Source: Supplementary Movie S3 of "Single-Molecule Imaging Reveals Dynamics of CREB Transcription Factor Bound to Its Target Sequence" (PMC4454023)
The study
The authors follow single fluorescent CREB molecules on DNA-coated glass and in nuclei of living mouse Neuro2a cells, to measure how long they stay in one place.

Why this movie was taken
It is one of a set of cell-free recordings comparing normal and mutant CREB, and different DNA sequences. Here human CREB carrying the point mutation R301L, made in a cell-free expression system, is fused to HaloTag and labelled with the red dye TMR. It is loaded in buffer into a flow cell whose glass is coated with short double-stranded DNA containing the CRE sequence. No cells are present. Total internal reflection (TIRF) illumination excites dye close to the glass, so a bright spot reports labelled protein at or near the surface; the DNA itself is not labelled. Single grey-scale panel, with no clock or scale bar in the frames seen. Images were acquired at 10 frames per second and the movie plays in real time; many file frames are repeats.

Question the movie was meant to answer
How do spots of this mutant CREB behave on the CRE-coated surface, and how long does each remain visible?

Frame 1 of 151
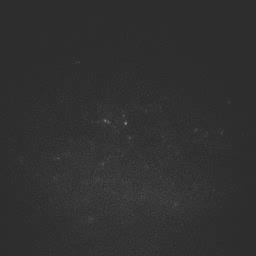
CREB grips DNA as a dimer: a leucine zipper pairs two molecules, and their adjoining basic regions enter the major groove to read the CRE, classically TGACGTCA. In cells, CREB bound there recruits coactivators, especially once phosphorylated, and switches on target genes. This flow cell strips that down to labelled protein, buffer and CRE DNA fixed on glass. R301L replaces a positively charged arginine in the basic region with an uncharged leucine. In other work, this change (the "KCREB" mutation) spares dimerization but severely weakens CRE binding, so the mutant should rarely hold the DNA for long. The recording tests this by asking how often spots appear and how long each lasts.

At this moment only a handful of mutant molecules or small groups sit near the surface: a close pair, one brighter compact spot with a faint neighbour, and several dim ones, over a diffuse glow that is probably mostly unbound protein and background. Sparse spots fit weak binding, but protein concentration and uneven illumination also affect the count. The brighter spot could be a dimer carrying two dyes, a small aggregate, or one better-lit molecule. A single frame cannot separate CRE binding from sticking to glass or non-specific DNA contact, nor give any dwell time.

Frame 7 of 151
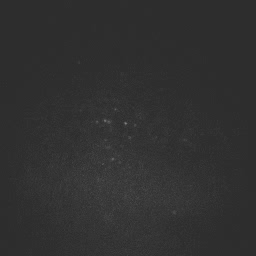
Two populations of mutant CREB are separating by lifetime. Most molecules touch the surface only briefly: the bright spot's faint neighbour and several dim spots farther out have gone, others came and went within this interval, and new ones now appear beside the close pair and below it. All this takes roughly 0.3 s, assuming one image every 0.1 s. Such rapid turnover is what weak DNA contacts would produce when the basic region cannot grip the CRE securely, although dye blinking or bleaching can also end a spot.

The close pair, the brightest spot and the dim one below it stay in place throughout. A site well below the pair also stays in use, but unsteadily: it flares more than threefold for one image and then fades to a trace, as a short second visit or a blinking dye would produce. All these proteins are held to something immobile, either CRE DNA or bare glass, and without a DNA-free control the movie cannot say which.

Two broader, hazier spots near the bottom shift position instead. A free protein would blur out within one exposure, so these are probably slowly diffusing aggregates and should not be counted as binding.

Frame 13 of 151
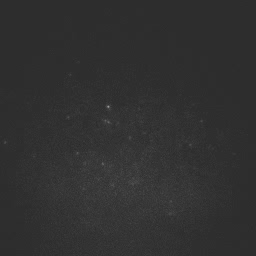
The mutant protein keeps exchanging at the surface within a few tenths of a second. The brightest molecule or small group, which had held since the first frame, is gone, with no dim remnant at its site. Detachment would look like this, but so would bleaching of one TMR dye. Several other contacts also end, and new ones appear, including a bright spot just above the close pair.

Not every contact is fleeting. The close pair and the dim spot to its lower right remain fixed. The site well below the pair, which flared and then faded to a trace, is clear again at the same position, so its fading was not a departure for good. The pair's brighter member has dimmed, perhaps through loss of one dye from a dimer or blinking. These survivors are either uncommon longer CRE contacts or protein stuck to glass; R301L weakens binding but need not abolish it.

The lower hazy spot has moved only slightly, so it may be loosely surface-attached rather than freely diffusing, as I suggested earlier.

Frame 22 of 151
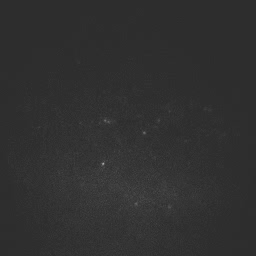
Most mutant CREB contacts are still ending within a few tenths of a second, while a few sites keep holding labelled protein. The bright molecule or small group above the close pair is gone in the very next image, a visit of at most about 0.2 s. The dim contact to the pair's lower right, visible since early on, lasts through most of this interval and then disappears, by unbinding, bleaching or blinking.

The spot below the pair flickers bright, dim, then bright again without moving. A protein that stays put while its dyes blink would do this, as would brief visits by a second molecule to the same site, so brightness dips should not be read as departures. The pair's two members also trade brightness, which weakens my suggestion of permanent dye loss from one of them.

A faint contact to the right of the pair brightens in place, perhaps through dye recovery or a second labelled molecule joining. Recurrent signal at fixed sites could reflect CRE DNA or sticky glass.

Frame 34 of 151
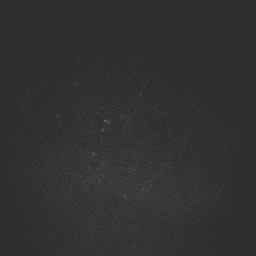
The close pair is now the only contact that has clearly held since the first frame, about a second in all, while almost every other mutant CREB contact has been replaced. The brightening contact to the pair's right is gone in the next image. Midway through this roughly 0.4 s interval, several dim proteins appear below the pair, and most are gone one image later. Visits this short fit a basic region that meets DNA but cannot hold it, though at 0.1 s sampling their true durations are unresolved.

The flickering site below the pair drops abruptly to a faint trace and stays near background. Bleaching, a dark dye or departure of one labelled protein could each do this.

A hazy spot at the lower right survives several images with small shifts, then vanishes, so it was probably loosely tethered. New contacts now sit just below the pair and farther down. The pair's long stay looks exceptional for this mutant, and could reflect glass sticking as readily as CRE binding.

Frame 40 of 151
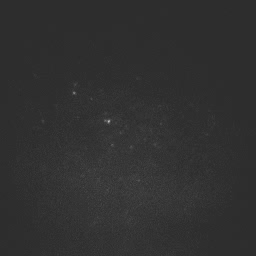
The surface-held pair gains signal while brief mutant CREB contacts turn over around it. Over this roughly 0.2 s interval, the pair's right member stays dim for one image, then jumps about threefold to become the brightest spot in view, while its neighbour remains faint. The centre of the brightened signal also lies off the member's usual position, by about a quarter of the pair's spacing. Bleaching can only remove signal, and a dark TMR dye recovering on the held protein should not move the centre this much, so another labelled protein probably landed right beside it. The pair has thus lasted about 1.3 s as a site, but that need not be one molecule's dwell time.

The contact just below the pair survives one more image and then disappears; the one farther down is already gone by then. A molecule to the upper right is seen clearly in only a single image. By contrast, a new bright arrival to the upper left holds its position for two images beside a fainter, persistent spot. Several dim contacts appear below and to the right of the pair. Arrivals therefore continue, consistent with R301L still allowing surface encounters but rarely lasting ones.

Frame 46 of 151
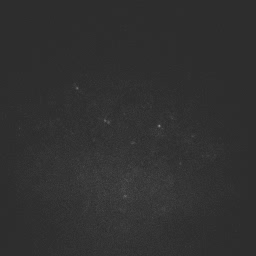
The mutant protein's extra signal at the close pair proves transient: its right member, brightest in the last note, is dim again one image later and stays dim, with its centre back at the usual position. A second labelled CREB making a visit of 0.2 s or less beside the held one explains both the loss and the return of position better than a TMR dye flickering or a protein joining stably. The pair's left member hardly changes, and the pair itself now spans about 1.5 s, which again suggests an anchored site with changing signal.

Elsewhere contacts still turn over within one or two images. The bright arrival to the upper left is gone in the next image, and the molecule now near it sits at a slightly different position, so it is probably a separate arrival. A dim contact below the pair brightens in place, then disappears. A new bright molecule lands well to the pair's right, and a dim, elongated spot below the pair may be one protein moving during the exposure or two neighbours.

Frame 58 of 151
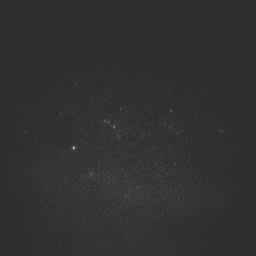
The mutant CREB shows a contact of intermediate length over this roughly 0.4 s interval. The protein well below the pair stays at one site for four consecutive images, varies in brightness, and is missing from the fifth. That is longer than most visits here, but far shorter than the pair's stay, now about 1.9 s. A weak CRE contact could last this long, though non-specific sticking or dye loss could produce the same trace.

Most other encounters remain brief. The bright molecule to the pair's right disappears by the next image, and another farther right is seen only once. A new arrival to the pair's lower left holds position for two images and becomes the brightest spot in view. It may have landed partway through the first exposure, or a second dye may have contributed. Fresh contacts also appear just below the pair's right member, while the pair itself stays fixed, making these more likely separate arrivals than movement of the anchored proteins.

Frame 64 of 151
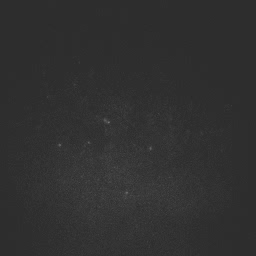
The mutant CREB turns over almost completely in about 0.2 s, leaving the close pair as the only clear survivor. The bright protein to the pair's lower left, seen in two images, vanishes in one step with no remnant. If it was a dimer carrying two dyes, as I suggested, loss of the whole complex explains this better than both dyes bleaching together; with a single dye, the two cannot be told apart.

The contact just below the pair also drops to a faint trace, while one to its upper right dims in place for one image and then goes. Three or four proteins appear in the first image and are missing from the next, where four others sit at new sites. None lines up with a departed spot, so these are probably fresh arrivals, though a short hop cannot be excluded for one on the right.

The pair now spans about 2.1 s, its members again trading brightness in place.

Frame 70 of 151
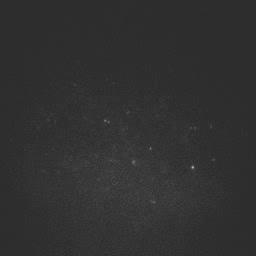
One mutant CREB molecule or small complex, among those that had just landed, now outlasts its neighbours: the one to the close pair's lower right keeps its site for all three images, about 0.2-0.3 s, with little change in brightness. R301L therefore still permits an occasional stay longer than a single image, though this site could be weak CRE contact, non-specific DNA contact or glass.

The arrival farthest left brightens in place for one image, then vanishes in one step. It may have landed partway through the first exposure, so its brightening need not mean a second protein joined. The contact below the pair disappears as a dimmer one appears slightly farther down, so either a short hop or a replacement is possible.

By the end, a bright, compact protein has landed well to the right, while a broader one below the pair probably moved during the exposure or is a small cluster. The pair remains fixed at about 2.3 s, still far outside the typical visit.

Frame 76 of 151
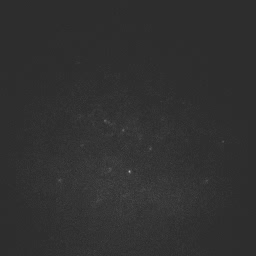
The mutant CREB to the close pair's lower right is becoming one of the longer non-pair contacts. It stays at one site through this roughly 0.2 s interval, now five images in a row or about 0.4-0.5 s, though it looks dimmer and hazier. That resembles the intermediate stay noted earlier and fits either weak CRE contact or non-specific sticking.

Around it turnover remains fast. The bright, compact protein to the right is missing from the next image, so brightness does not predict a long stay. The broad one below the pair also vanishes. A protein appearing directly below the longer-lived contact lasts a single image. The faint one farther down reappears slightly displaced and then goes, which could be a short hop or a replacement.

Several new arrivals close the interval, the brightest well below the pair. The pair's left member holds at about 2.5 s, but its right member fades almost to background. Blinking, bleaching or departure are all possible, and its earlier recoveries argue against calling this an exit yet.

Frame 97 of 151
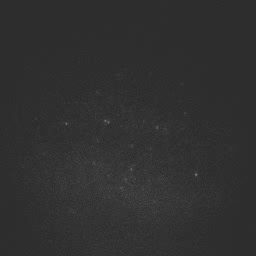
The longer mutant CREB contact to the close pair's lower right becomes the best record so far of one site gaining and losing signal. Dim at first, it brightens sharply for two images, returns to about its earlier level, and is only a faint trace by the end of this roughly 0.7 s interval. It has lasted about 1 s in total. A second labelled protein joining briefly, or a second dye switching on and off, could explain the rise; neither proves stable CRE binding.

Two dim proteins lower down show intermediate stays: the left one holds for five images, the right one for three. Near the latter, a separate site gives dim signal in two images, is undetectable in the next, then ends as the brightest spot in view, so it may have been revisited or blinked.

Most other arrivals last one image. The pair's right member recovers, ruling out permanent exit or bleaching as the explanation for an empty site, unless a new protein replaced it. The pair now spans about 3.2 s.

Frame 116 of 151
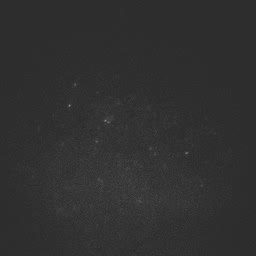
The mutant CREB site to the close pair's lower right is still occupied, so the faint trace in my last note was not the end of that contact. Signal persists there through this roughly 0.6 s interval, dim at first, then bright for two images and dim again at the same position. If labelled protein has remained since its arrival, the stay is now about 1.7 s. This second rise and fall resembles the first, which could mean a TMR dye blinking on a held protein or repeated short visits by another labelled CREB. The site may therefore be CRE DNA or sticky glass, and its duration need not be one molecule's dwell time.

A second, dimmer contact farther to the lower right also holds one position through all six images, about 0.6 s, and so joins the intermediate stays. Elsewhere most contacts still fail quickly. The brightest protein from the previous note is missing from the next image, and the one left of the pair dims in place before vanishing. Fresh bright arrivals now sit to the pair's upper left and right. The pair remains fixed at about 3.8 s.

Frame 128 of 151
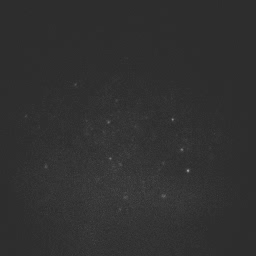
The mutant CREB pair changes in a new way: its left member, present in every earlier image, drops to background in the last image while the right member stays at its site. Since the two signals end separately, the pair is probably two neighbouring molecules or complexes rather than one unit that detaches whole. After about 4.2 s, bleaching, unbinding or a dark TMR dye could each explain the loss, and one image cannot show that it is permanent.

The long-lived contact to the pair's lower right stays visible for three images, brightening, fading and partly recovering, and is undetectable in the fourth. Its site has been in use for about 2.1 s, though earlier recoveries make this ending provisional too. The intermediate contact farther to the lower right lasts one more image, about 0.7 s in all, and then goes.

An arrival to the pair's upper left holds its site throughout, about 0.4 s, dimming and then partly recovering. Other contacts turn over fast: few remain midway, then several bright ones appear on the right, one lasting two images. Such uneven arrivals fit random encounters from solution, with no change in CREB's affinity needed.

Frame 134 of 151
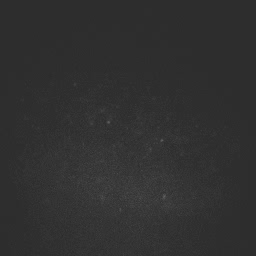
Mutant CREB on the surface thins out over about 0.2 s as most contacts end and few bright ones replace them. Of three bright proteins on the right, the upper one is missing from the next image. The lowest dims sharply in place before going, and the middle one brightens to become the strongest spot in view, then is lost in the last image. Opposite changes in neighbours argue against a shared illumination or focus change; partial exposures at arrival or departure, dye blinking, or a change in labelled copies could explain them.

The long-used site to the pair's lower right, undetectable in the last note, shows dim signal again at exactly the same position in both new images. Its disappearance lasted only one image, so it was a blinking dye or a quick replacement rather than the end of that site.

The pair's right member stays fixed, dimming then recovering, so its site now spans about 4.4 s. Its left partner shows no recovery; a faint signal to the left lies well away from that member's site. The contact to the upper left persists dimly, about 0.6 s in all. Two lower contacts also hold through all three images, one fading and recovering. R301L thus still leaves a minority of longer stays, whether on CRE or glass.

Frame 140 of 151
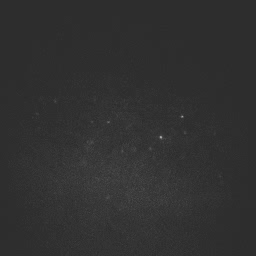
Labelled mutant CREB keeps reaching the surface this late in the recording: after a dim image, two bright, compact arrivals appear on the right. The thinning in the last note was therefore a chance lull rather than exhaustion of labelled protein. The nearer one lands close to where a protein was lost one image earlier but is clearly offset, so a new encounter is more likely than the same molecule recovering.

The pair's right member holds its site, now about 4.6 s. Its left partner's site stays at background, so that loss now looks lasting, by unbinding or bleaching. A faint signal farther left recurs in all three images, but it lies more than three pair-spacings from the lost member and is a separate weak contact.

The dim protein beside the nearer arrival, present in all three images, is the long-used site to the pair's lower right, gaining signal in place. The upper-left contact ends after about 0.7 s, and the one far below fades and goes. A hazy spot at the lower left shifts steadily while others stay fixed, suggesting loose tethering or successive visits.

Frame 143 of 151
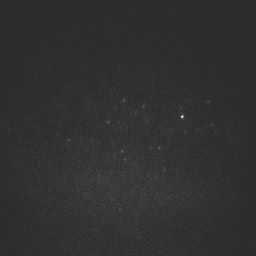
Two mutant CREB arrivals that landed together now part ways within about 0.1 s, as expected when each contact ends at random and independently. The nearer, brighter one is missing from this next image, a visit of 0.2 s or less, while the farther one brightens at its site to become the strongest spot in view. Their opposite changes, again in neighbouring proteins, argue against a shift in focus or illumination. The survivor may have landed partway through the previous exposure, or a second dye or labelled protein may have contributed. So initial brightness again fails to predict how long a contact lasts.

A dim protein appears below the departed one, probably a separate arrival, though a short hop is possible. It lies beside the long-used site to the pair's lower right, which dims but remains detectable. Several other dim contacts also appear, including two above the pair's right member. That member still holds, now about 4.7 s, while its left partner's site remains at background. The separate faint contact farther left has gone, as have the hazy signals on the left.

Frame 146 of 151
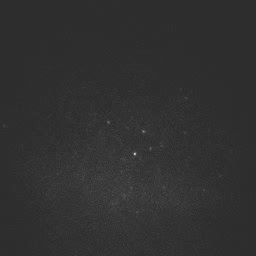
The farther of the two mutant CREB proteins that landed together has now left too, about 0.1 s after its partner. Although it had been the strongest spot in view, no remnant marks its site, so its signal probably lasted no more than about 0.3 s. Unbinding of a poorly gripped protein fits, but bleaching would look the same.

New encounters replace the lost ones: a compact, bright protein lands to the lower right of the pair's surviving right member, with a dimmer one above it. Both sites are clearly offset from the departed spots, favouring fresh arrivals. The two contacts above the pair are also gone after a single image.

The right member itself hardly changes, and its site now spans about 4.8 s, while its left neighbour remains undetectable. Just beyond the new bright protein, the long-used site to the pair's lower right roughly doubles its signal without moving, another of its repeated rises and falls. A dim neighbour of that site appears slightly displaced, through either a short hop or replacement. Brief visits therefore still dominate around a few anchored sites, whose attachment to CRE or glass remains unresolved.

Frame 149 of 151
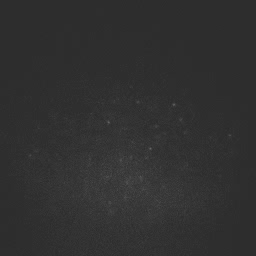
The mutant CREB loses its brightest contact within one image. The compact protein that had just landed to the lower right of the pair's surviving right member is gone without a remnant, and so is the dimmer one above it, each visit lasting 0.2 s or less. Meanwhile the fainter contact just beyond them, the long-used site to the pair's lower right, keeps its signal and position. It has now been in use for about 2.8 s with only one image clearly empty, so a modest signal again outlasts a bright one. A faint site farther right also persists.

Fresh molecules land above and to the right, the strongest well away from any departed spot, so encounters from solution continue at about the same pace.

The right member still holds, at about 4.9 s, with its left neighbour undetectable. Because that site was occupied in the first image and remains so close to the recording's end, its occupancy is a lower limit. Such a stay is unlike the typical R301L visit, and probably reflects glass sticking or an unusual DNA contact, or repeated occupancy, rather than the mutant's usual grip on CRE.

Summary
CREB normally dimerizes and inserts its basic regions into the CRE's major groove. Published work describes KCREB, the dominant-negative form, as unable to bind CRE while still pairing with normal CREB (PMC7532970). Over about 5 s, labelled mutant protein met the CRE-coated surface continually, and about four in five clear contacts lasted one or two images (up to about 0.2 s). Arrivals continued to the end, with chance lulls such as the one near 4.5 s. A minority held for about 0.4-0.7 s. The close pair was the main exception: its left member was present in every image until it dropped out near 4.2 s and did not return, while its right member, despite fading near 2.5 s, was still occupied at 4.9 s. A site to the pair's lower right was in use from about 2.1 s to the end, clearly empty in only one image (frame 128). Site occupancy need not be one molecule's dwell.

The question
Mutant spots are sparse and mostly short-lived: apart from the pair, almost nothing in frame 1 survives to frame 40. The companion movies show what this means. Normal CREB on CRE (Movie S1) fills the surface with about 70 clear spots per image, against about five here, and about nine in ten of those in its first image are still there 5 s later. Normal CREB on the unrelated κB sequence (S2) looks like R301L on CRE, with about four in five contacts lasting one or two images. The mutation therefore removes most of the long, sequence-dependent binding, provided protein loading and illumination were similar. Normal CREB's spots are dark in only about 5% of images, so dye loss or blinking alone is unlikely to end most mutant visits. Single sites lasting 5 s also occur in S2 and with the L318/325V mutant (S4), so the few long stays here need not be CRE binding. Visits shorter than 0.1 s are not resolved, stays spanning the recording's ends are cut off, and there is no DNA-free movie.

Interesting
First, signal recurs at fixed sites: to the pair's lower right (frame 64 to the end, flaring two- to threefold near frames 82-85 and 110-113), to its upper left (faintly about frames 25-73, again 116-137), and below it (flares at frames 2, 16 and 22). Recurrence is fairly certain; its cause is not. Sticky glass, exposed DNA clusters or blinking held protein could produce it. Labelling the DNA sparsely in a second colour, and imaging DNA-free glass and HaloTag alone, would test this.

Second, the pair's right member brightens about threefold in frame 40, and the centre of the signal shifts by about a quarter of the pair's spacing before returning. A second labelled protein probably landed briefly beside it; confidence is moderate. The flares at the lower-right site stay centred, so there a dark dye recovering or a partner joining the same complex are equally plausible. Labelling CREB with two colours would show whether a second protein arrives.

Third, several bright spots vanish in one step without remnant. Given how rarely normal CREB's spots go dark, departure is the likelier cause, and some could be whole dimers, though with low confidence because dye number is unknown. TMR is known to photoswitch (PMC11301680), so blinking is not excluded. Two-colour dimers should lose both signals together. Faster imaging and varied laser power would separate departure from blinking and bleaching.

